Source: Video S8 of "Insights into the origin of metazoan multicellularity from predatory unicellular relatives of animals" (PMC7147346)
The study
The authors isolated new single-celled holozoans, protists related to animals, from freshwater samples, kept them in clonal culture, and described their cell forms, behaviour and life cycles by light and electron microscopy.

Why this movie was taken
It is part of the basic light-microscope description of one species, Syssomonas multiformis (clone Colp-12, from a freshwater pool in Vietnam). It records a cell and a cyst with vesicular structures inside. The cells are live and untreated, with no genetic modification and no fluorescent marker; colours in the image do not report any molecule. Cultures were observed at 22 °C and were supplied with the flagellate Parabodo caudatus, itself grown on the bacterium Pseudomonas fluorescens. Live imaging used differential interference contrast (DIC) with a 63x water immersion objective and an analog video camera. Single panel. The opening and closing frames show no clock or scale bar; frame interval and total real time are not stated, and it is not stated whether the movie is continuous or joined from several clips.

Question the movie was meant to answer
What do cells with internal vesicular structures look like, and does their form or content change over the period of observation?

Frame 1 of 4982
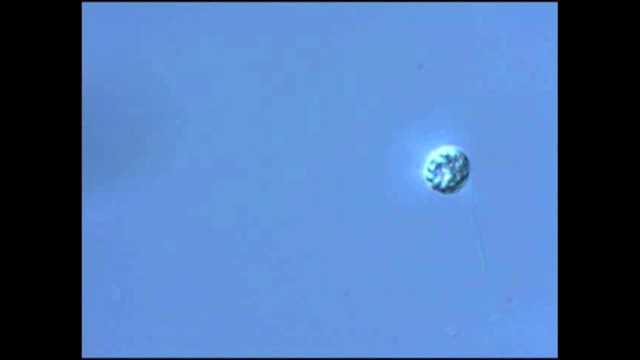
Syssomonas multiformis is a unicellular holozoan, a protist relative of animals. From other work, its swimming form is a rounded cell driven by a single posterior flagellum, the arrangement typical of opisthokonts. It preys on other flagellates, here the supplied Parabodo caudatus, and digests them in food vacuoles. It can also become amoeboflagellate or amoeboid, or round up into a cyst, so a spherical outline alone does not identify its life-cycle stage.

This cell is spherical and still carries a flagellum: a faint, nearly straight filament leads away from its margin for about one and a half to two cell diameters. That favours a flagellate over a mature cyst. No pseudopodia or separate cyst wall can be made out, and one frame cannot show whether the flagellum is beating.

The cytoplasm is crowded with refractile, rounded bodies that give it a coarse relief in DIC, which responds to differences in optical path. They are probably vesicles, but could include food vacuoles, reserve granules or early internal partitioning; without a marker, their content is unknown. The untreated cell is being watched to see whether these bodies move, fuse, swell or are released, and whether the cell keeps its flagellum or encysts.

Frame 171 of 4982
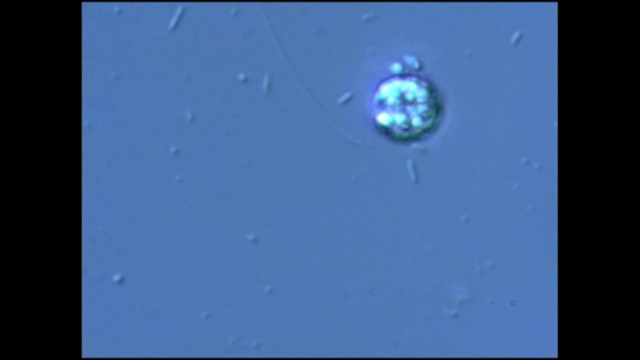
The flagellate stayed motile through the first part of this interval: it shifted back and forth by about two cell diameters, left the focal plane and returned. Its diameter stayed about the same, and its vesicle pattern kept changing, probably because the cell rolled and different depths came into focus, so this is not evidence of fusion or swelling. Its flagellum was mostly not resolved, so the beat itself cannot be read.

The current cell is in a new clip, since the surroundings change abruptly between views and rod-shaped bacteria, likely the *Pseudomonas* feeding the prey, are now plain. It appears about one and a half times wider, but this is probably higher magnification and not growth, because the out-of-focus shading of the earlier background has gone too. It may therefore be a cell of the same size, and either the same individual or another. A long, gently curved flagellum runs from near its margin for about three cell diameters, so it is a flagellate as well. Rounded refractile bodies pack its cytoplasm, perhaps food vacuoles or reserves. The small bodies against its outer surface could be adhering debris or expelled material; no release was seen.

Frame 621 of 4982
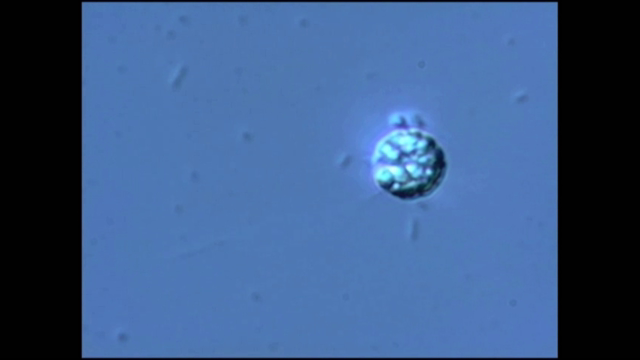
This cell is confirmed as a flagellate. It keeps a single flagellum inserted at one point on its margin and repeatedly repositions it: trailing outward in a shallow curve, then nearly straight, then bent sharply near its base and swung up alongside the cell. By the scale bar, the cell is about 15 µm across and the flagellum roughly 45 µm long. Slow, dynein-driven bending probably contributes, but fluid drift could also move the filament, and these widely spaced frames do not reveal a beat frequency.

The flagellum produces no net swimming: the cell keeps its place relative to neighbouring resting bacteria, so its apparent displacement is a field shift. It is probably stuck to or settled on the glass.

Its vesicles hold the same arrangement, including the large refractile body near the flagellar base; small differences follow focus. No fusion, swelling or release is visible. The outer bodies also stay in place, which favours adhesion over ongoing expulsion.

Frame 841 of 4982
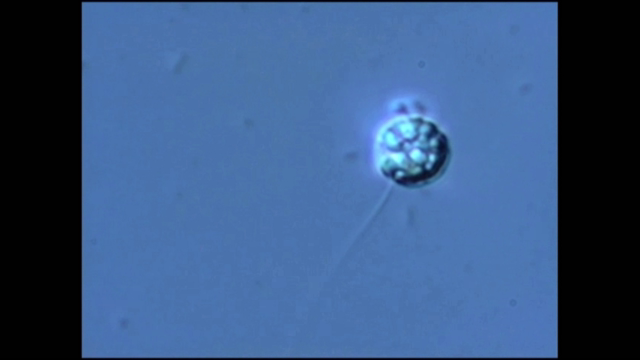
The tethered flagellate keeps working its single flagellum without going anywhere. The flagellum twice hooks sharply near its base and lies back alongside the cell, swings outward between these in shallow or S-shaped curves, and ends extended almost straight away from the cell. Returning to the same hooked posture while nearby resting bacteria stay put favours active bending, probably by axonemal dynein, and weakens passive fluid drift as the explanation. The sampling still gives no beat rate. Thrust is apparently insufficient to free the cell, which keeps its place relative to those bacteria and is probably still attached to the glass. Other rods come and go between views, probably swimming or drifting bacteria; none is seen being captured.

The cell stays round and about the same size, and its vesicles remain distinct and similarly packed. The large body near the flagellar base looks less sharp, but neighbouring bacteria changed contrast too, so a focus shift explains this better than digestion or fusion. The outer bodies remain attached, and nothing suggests encystment.

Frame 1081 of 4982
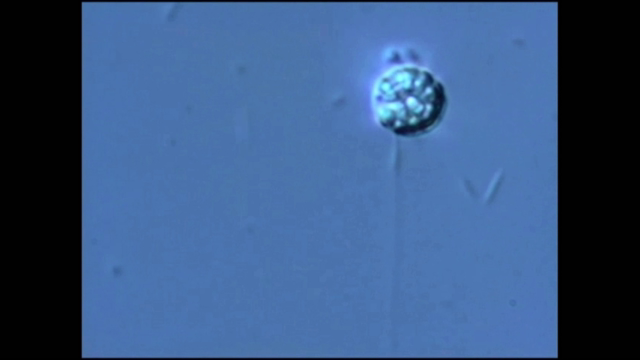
The anchored flagellate has gone from sweeping its flagellum to holding it almost straight. Early in the interval the flagellum bends sharply near its base and lies off to one side, then swings through roughly a quarter turn and stays extended in nearly the same direction in the later views. Axonemal dynein probably drives the bend and swing; the straight phase could be a pause, or low-amplitude beating missed by this sampling. The flagellum keeps its full length, about three cell diameters, so there is no sign of the resorption that might precede encystment.

The cell holds its place among resting bacteria to within about a micrometre, so it is still probably attached to the glass. One rod now overlaps the proximal flagellum, but contact is uncertain and no ingestion is seen. Two other rods have arrived nearby.

The vesicles and the outer bodies keep their arrangement, blurring and sharpening together with focus. They show no fusion, swelling or release, suggesting a stable cell interior over this period.

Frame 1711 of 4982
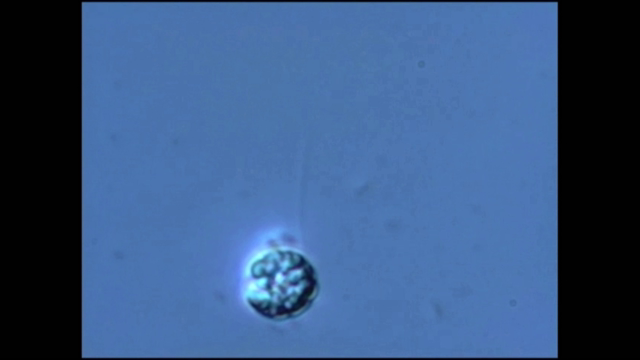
The anchored flagellate has probably begun to wind its flagellum in beneath its body. The flagellum swings one way around the cell through about half a turn, so that it now points opposite to where it began, and the part that sticks out falls from about 45 µm to about 25 µm. It is curved midway, then nearly straight, and it emerges at successive points around the edge while the outer bodies and the large refractile body keep their orientation. The cell body therefore does not turn with it, the earlier marginal insertion is doubtful, and the base is probably hidden against the glass side of the cell.

In a companion movie of this species, labelled flagellum convolution under the cell body, a resting flagellate shows the same one-way sweep and loss of visible length. Low-activity axonemal bending could drive it. Flow alone would carry the filament but would not shorten it; tilt out of focus could hide some length, though the flagellum is also shorter when the resting bacteria are sharp.

The cell keeps its place beside resting rods, so it is probably attached. Its vesicles now look coarser with darker boundaries, but focus changed too, so fusion or swelling cannot be inferred.

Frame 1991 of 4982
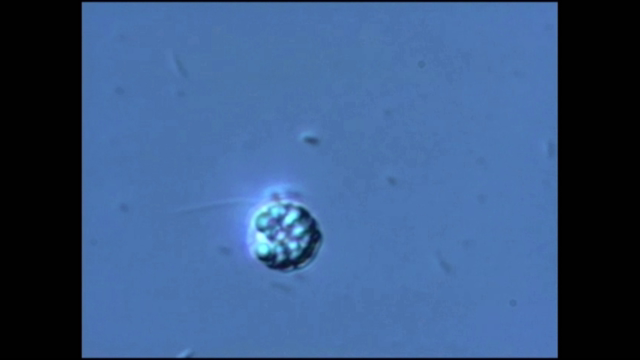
The anchored flagellate carries its flagellum on through another quarter turn in the same direction as before, then holds it near that line with only small changes in curvature. The protruding part is shorter still, from about 25 µm to about 15 µm, and its free end can now be seen not far from the cell. A steady one-way swing with a shrinking free length is what winding beneath the cell body would produce. Part of the shortening early on, when focus lies high in the cell, is optical, but the flagellum stays short once it sharpens again. This could precede loss of the flagellum and settling into a non-swimming stage, though no other sign of that is visible.

The cell body keeps its orientation and its place beside the rods at its edge, which supports continued attachment. Midway, the rods sharpen while the cell blurs, so most of the cell body lies at a different depth from them, as expected for a sphere resting on a surface.

The vesicles brighten and lose their dark boundaries during this refocusing, then regain them in much the same arrangement. That reversal supports optical depth as the cause of the earlier coarser look. No fusion, swelling, release or cyst wall is visible.

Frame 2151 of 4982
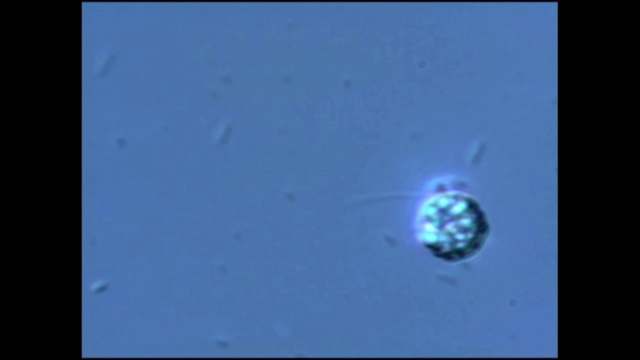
The anchored flagellate has paused: its flagellum keeps the same shallow curve and direction throughout, where earlier it swung steadily around the cell. Only about 14 µm of it protrudes. It is sharp up to its free end when the resting bacteria are sharp, so the shortness is not simply a distal part lost out of focus; most of its former length is probably wound under the cell or withdrawn. Axonemal dynein may be idle or producing only small bends that this sampling misses. Free rods change places around the flagellum without any matching deflection, so strong flow is unlikely here. The free part probably lies near the glass and could be stuck there too.

The cell's large displacement is a field shift, since the two rods at its edge move with it and keep their spacing. A new rod settles within about a cell diameter, but the flagellate makes no visible response and does not capture it.

The vesicles alternate between bright, merged-looking bodies and separate, dark-edged ones as focus shifts, and both appearances recur. The finer pattern at the end therefore probably reflects another optical depth, not fragmentation. The outer bodies remain attached, and no release or cyst wall is seen.

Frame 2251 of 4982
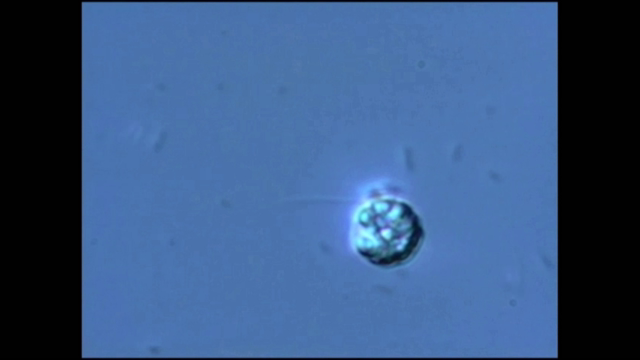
The anchored flagellate stays quiet. Its flagellum straightens slightly and its outer part shifts by a few degrees early on, then it holds nearly the same line. Weak axonemal bending or a slight push from the surrounding fluid could do this. If the shift is real rather than a focus effect, the outer part is not firmly stuck along its length, as I suggested it might be. The cell keeps its spacing from the resting rods, so its overall displacement is again a field shift.

One nearby rod turns by roughly 20 to 30 degrees while keeping its place, probably a bacterium pivoting on a point of attachment. Two more rods appear beyond it, and the flagellate shows no feeding response.

When focus reaches the bacteria on the glass, the vesicles blur into bright patches; as it moves back into the cell, they resolve as large, rounded, closely packed bodies with dark borders. This arrangement then persists through the last views, which supports separate compartments. No fusion, release or cyst wall is seen.

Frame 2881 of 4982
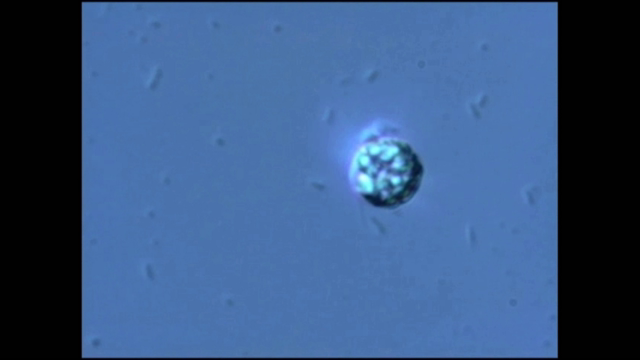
The anchored flagellate resumes winding its flagellum around itself. The flagellum tilts away from its former line, passes the rod at the cell's edge, is gently curved about midway, and ends pointing toward the rod below the cell, a further quarter turn in the same direction as before. Since it began, it has made about one full turn around a cell body that has not turned. Its protruding part shrinks again, from about 14 µm to about 10 µm, and stays short when the resting bacteria are sharp. This fits convolution beneath the cell followed by withdrawal, as in the companion movie of this species; a coil under the cell is not itself resolved. The quiet phase was therefore a pause, although the movement now looks like loss of the flagellum more than swimming activity.

High focus shows large, rounded, dark-edged compartments packed around the centre, with a notch in the margin between two of them. They could be food vacuoles, reserve bodies or lobes of divided cytoplasm. As focus descends, the familiar finer bright pattern returns and the notch disappears, so the cell has not visibly cleaved, fused its vesicles or released any.

The cell keeps its size, outer bodies and place beside the neighbouring rods. One rod pivots where it rests, and no feeding or cyst wall is seen.

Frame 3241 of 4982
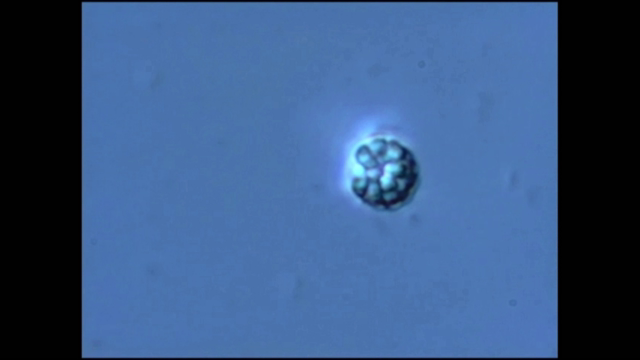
The anchored flagellate has almost lost its visible flagellum while its interior stays stable, with compartments that differ between its lower and upper parts. Early on, a stub of only about 4-5 µm still leaves the margin beside the rod below the cell; it is shorter than before at the same focus, which supports continuing withdrawal, and it is lost from view when focus rises.

While the bacteria on the glass are sharp, the cell shows its finer bright pattern. As focus rises, about ten rounded, dark-edged bodies, roughly 3–4 µm across, appear packed around a central one and then keep their positions. The marginal notch seen earlier returns at the highest focus and softens as focus drops slightly, so it is probably a gap between bulging compartments near the top of the cell, not a furrow now cutting in.

The compartments are probably large vacuoles or reserve bodies. In other work this species divides inside cysts into several flagellated daughters, but here no body separates, moves or bears a flagellum, which weakens the divided-cytoplasm reading without excluding it.

One rod appears at the cell edge and is soon gone, without visible capture.

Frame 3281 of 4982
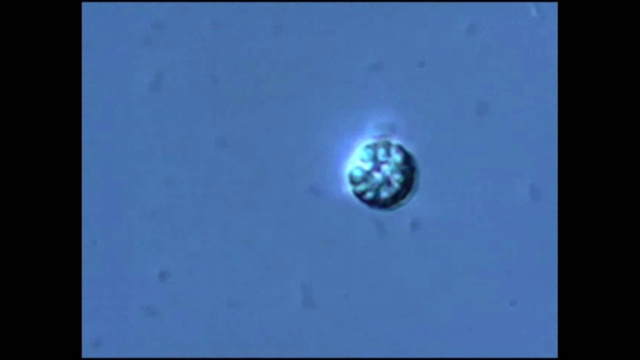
The cell has probably been picked up again after a gap in filming, and its interior is no longer arranged as it was. Just after the start, the illumination jumps and the packed upper bodies with the notch beside them give way at once to a radial rosette: rounded bodies line the margin and narrower ones converge on a bright centre. Focus is also somewhat lower, but none of the depths passed through earlier matched this pattern closely, so depth alone is a poor explanation. The bodies may have been rearranged, or the cell may have rolled. The rosette then holds to the end, with no body moving, fusing or leaving.

The outline stays round, smooth and the same size. Large vacuoles or reserve bodies crowded around a central cytoplasm would probably look like this, but closely pressed daughter cells could form a similar rosette, and no nuclei or flagella are resolved to decide.

The cell keeps its spacing from the rods beside it, so it is the same individual, still attached. A rod that appears and shifts some distance away is probably a swimming bacterium; the cell shows no response. No flagellum can be made out.

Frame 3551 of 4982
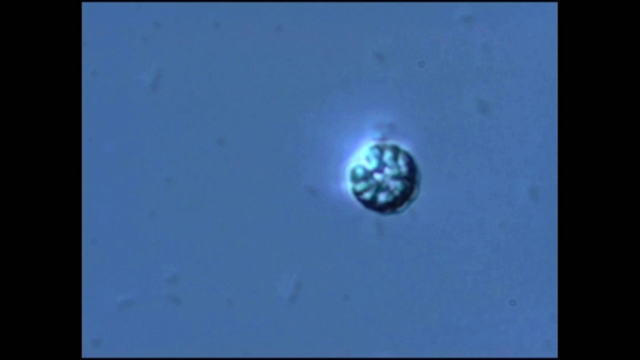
The anchored cell no longer shows a flagellum at any depth, including the level of the glass where it was last sharp, so the flagellum has probably been withdrawn or lost. The short, straight segment below the cell is a bacterium that lay beside the flagellum earlier; it does not weaken the evidence that the flagellum swung around the cell.

At the glass, the cell's interior also differs from before: two large bright bodies lie side by side near the attached outer material, which now forms a stack reaching away from the margin instead of a row along it. The contents or the cell's orientation therefore changed in the unfilmed gap. Within this interval the interior is stable: the radial rosette is lost as focus drops, the finer pattern holds across several views, and the rosette returns at the end around the same bright centre. No compartment moves, fuses or leaves. Large vacuoles or reserve bodies at rest remain the simplest reading, though still, tightly pressed daughter cells are not excluded.

The outer bodies sharpen with the resting rods, so they lie near the glass, and probably adhere there. One rod pivots by roughly 25 degrees and others come and go, without any visible feeding response.

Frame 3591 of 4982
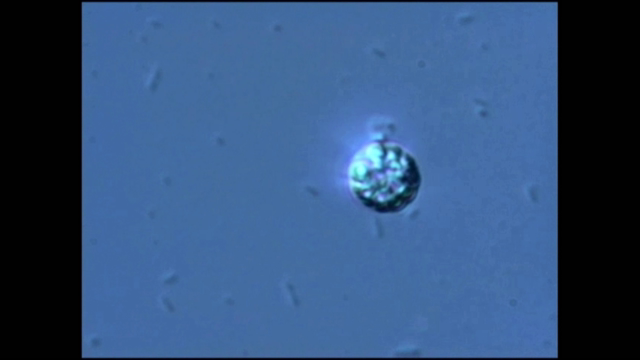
The anchored cell keeps its interior unchanged while focus passes down through it, beyond the glass and partway back. At the level of the resting bacteria, the same two large bright bodies near the attached outer material, with the same smaller ones around them, appear before and after the cell blurs completely. This reversal again argues against fusion, swelling or release, and fits stable vacuoles or reserve bodies, though it cannot identify their contents.

The short segment below the cell sharpens with the bacteria and keeps its place and length, so it is probably a rod, not the flagellum. One or two very short, fine lines recur on one side of the margin at glass level; they could be thin cell extensions, a fragment of flagellum in view or adhering bacteria. The flagellum itself is not resolved.

One nearby rod pivots by roughly 30 to 40 degrees in place, probably about an attachment point. The cell shows no feeding response.

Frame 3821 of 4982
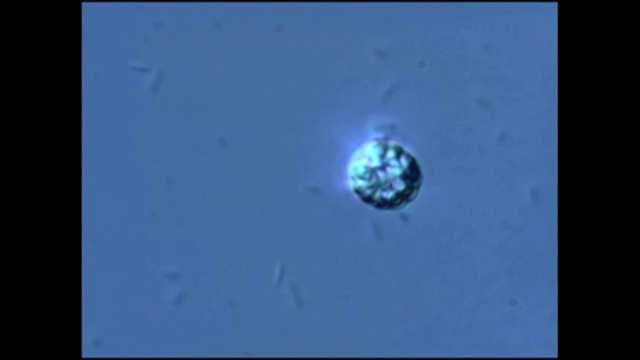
The anchored cell keeps its interior unchanged through another pass of focus. As focus rises above the glass, the finer bright pattern gives way to larger, dark-edged bodies radiating around a bright centre. The pattern at glass level returns with the same large bright bodies near the attached outer material, and then the radial arrangement begins to reappear. No body moves, fuses or leaves. Resting vacuoles or reserve bodies remain the simplest reading, though tightly pressed daughter cells are still possible. The outline stays round, without a resolved cyst wall or flagellum.

The bacteria are more active than the cell. The small rod at its lower margin shortens to a compact dot, shifts slightly outward and ends close to the cell again, probably by tilting on end or pivoting while loosely attached. Another resting rod changes its angle in place. At the end, new rods look crisp while the resting ones are blurred, so they are probably swimming above the glass. The cell neither captures them nor visibly responds.

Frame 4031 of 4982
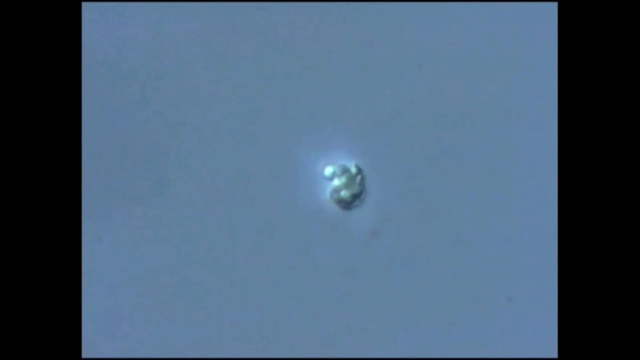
By the movie's own labels the observation now spans days, so the stability I reported earlier applied only to short clips. On day 4 the cell is lumpy like a mulberry instead of smoothly round. It looks about a third smaller, but the shaded background of the first clip has returned, so the magnification has probably dropped by the same factor and the cell is still about 15 µm across. Rounded bodies bulge at its surface, with no clear space or resolved wall around them. Loss of cytoplasm between reserve bodies or vacuoles could make the surface lumpy without reducing the overall width; a cyst packed with such vesicles is also possible, and no flagellum is resolved.

The bodies keep their arrangement as focus passes to the crowded bacteria on the glass and back. The label for days 5 to 8 appears while this same clip is still running, with the same bacteria around the cell, so it probably announces the views that follow and does not show days of stability.

At the end a new view shows an irregular cell with one bright body protruding beside a deep gap. That could mean collapse, or a vesicle being extruded, but the transition is not shown. No flagellated daughter is seen, which weakens the division reading further.

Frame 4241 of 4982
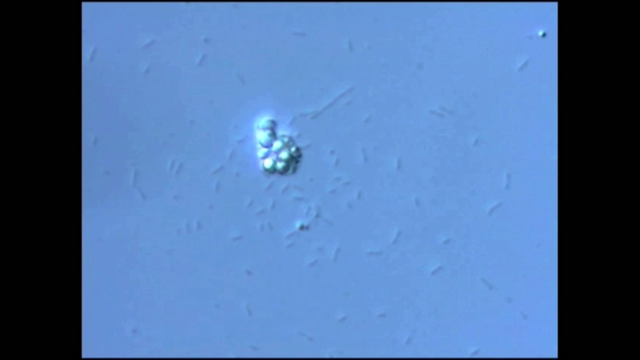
The cell now looks like a loose cluster of about a dozen rounded, refractile bodies, with no smooth surface or cyst wall resolved around them. The irregular cell first holds its shape: the protruding bright body neither advances nor detaches, which weakens active extrusion. A new view then shows the bodies sharply among bacteria resting on the glass. A long filament and a small dark particle keep the same separation here as on day 4, to within about a micrometre, so this is the same field and probably the same individual. The cell lies about 15 µm, one cell diameter, from its day-4 place relative to them. It was therefore not firmly fixed, but the move was not filmed and could be passive.

The cluster later changes outline, with two bodies stacked at one end beside an open notch in the margin. Magnification and landmarks agree, so the bodies have probably loosened, although focus and illumination also changed.

Persistent vacuoles or reserve bodies left after the cytoplasm shrank or degenerated would fit, although a living, vesicle-filled resting cell is still possible. No body is seen to swim off or bear a flagellum, which continues to argue against daughter cells.

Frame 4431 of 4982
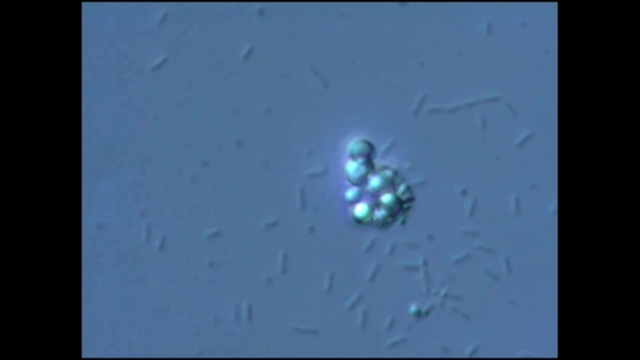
The cell remains a stable cluster of rounded bodies. The two stacked bodies, the open notch beside them and the granular margin opposite persist through most of the interval, then reappear after a focus shift and a change of view. The particle below the cluster and a nearby pair of rods are also recognisable and spread apart in proportion to it, so the roughly 1.5-fold enlargement is magnification, not swelling.

Some bodies now look more separate, with clearer gaps and the end body joined to its neighbour at a narrow contact. Loss of the cytoplasm between persistent reserve bodies or vacuoles would fit, but better resolution could reveal gaps already there. No body detaches or moves on its own, which again weakens active release and motile daughters. No surrounding wall is resolved, and viability cannot be judged.

The long filament, probably a bacterial chain, now lies at a different angle and farther from the cell, so it is a less reliable landmark than I assumed.

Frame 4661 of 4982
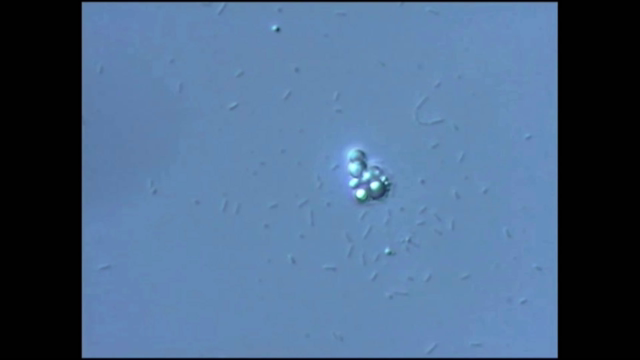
The cell persists as a cluster of rounded bodies, with one possible local rearrangement. Through most of the interval only the focal depth changes: the bodies look alternately bright and dark-edged, while the stacked pair, the open notch and the granular margin keep their places. A new view then shows the whole cluster about a third smaller, but a neighbouring pair of rods closes up by about the same factor, so this is lower magnification, not shrinkage.

In that view, one large, dark-edged body lies opposite the notch where two or three smaller ones were resolved before. Vacuoles or lipid-like reserves could coalesce as their membranes fail, but fusion was not seen, and different depth and resolution could explain the change.

The probable bacterial chain has gone from a gentle curve to a hook, so time has probably passed between views. The cluster stays together meanwhile, with no motile daughters, although its viability remains unknown.

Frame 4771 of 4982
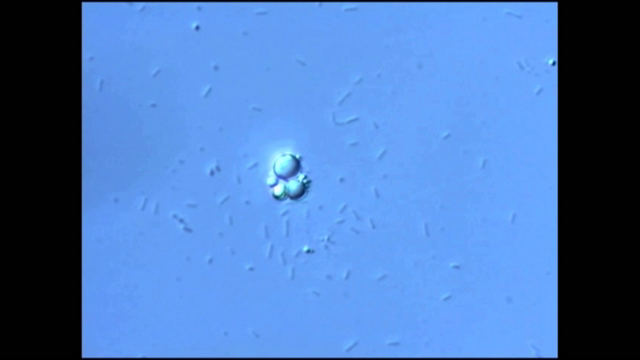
Several of the rounded bodies have probably coalesced, leaving about four or five where roughly eight were resolved. Through most of the interval the cluster only blurs and sharpens with focus. Then, in a new view, the stacked pair and open notch are gone, and one smooth sphere about one and a half times the diameter of either stacked body takes their place. The surrounding rods and nearby particles keep their spacing, so neither magnification nor a different cell explains this.

The sphere's volume is roughly what three or four of the former bodies would supply, which favours merging over simple swelling. Lipid-like droplets or vacuoles could fuse this way, rounding up under surface tension as the barriers between them failed. The merging itself was not recorded, so rearrangement with swelling is possible. Daughter cells now look very unlikely.

The body beside the granular margin keeps its place, which makes its earlier enlargement more credible. New bacteria nearby suggest elapsed time. The change fits late degeneration, though viability remains unproven.

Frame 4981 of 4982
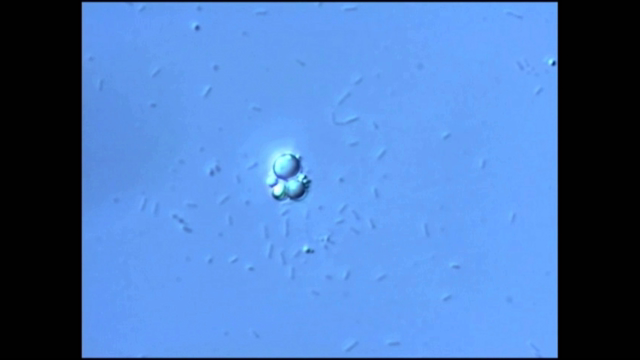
The cell remnant ends the movie as a stable cluster: one large sphere, a second sizeable body and two smaller ones, still attached to the granular margin. None merges, swells or detaches. The large sphere keeps its smooth outline and size through a slight refocusing, which supports it being a real single body. Neighbouring bodies touch without merging, so membranes or other surface barriers probably still separate them, and coalescence, if that formed the sphere, is not continuing visibly on this timescale.

The only clear movement is bacterial: a rod appears below and to one side of the cluster and shifts by about its own length before returning close to the same place. It is probably loosely attached or weakly motile; the other rods mostly stay put.

Overall, the vesicular contents stay stable within clips but differ between views, consistent with slow degeneration into persistent droplets or vacuoles. No flagellum, cyst wall or daughter release is seen here, and neither viability nor continuity with the early flagellate is proven.

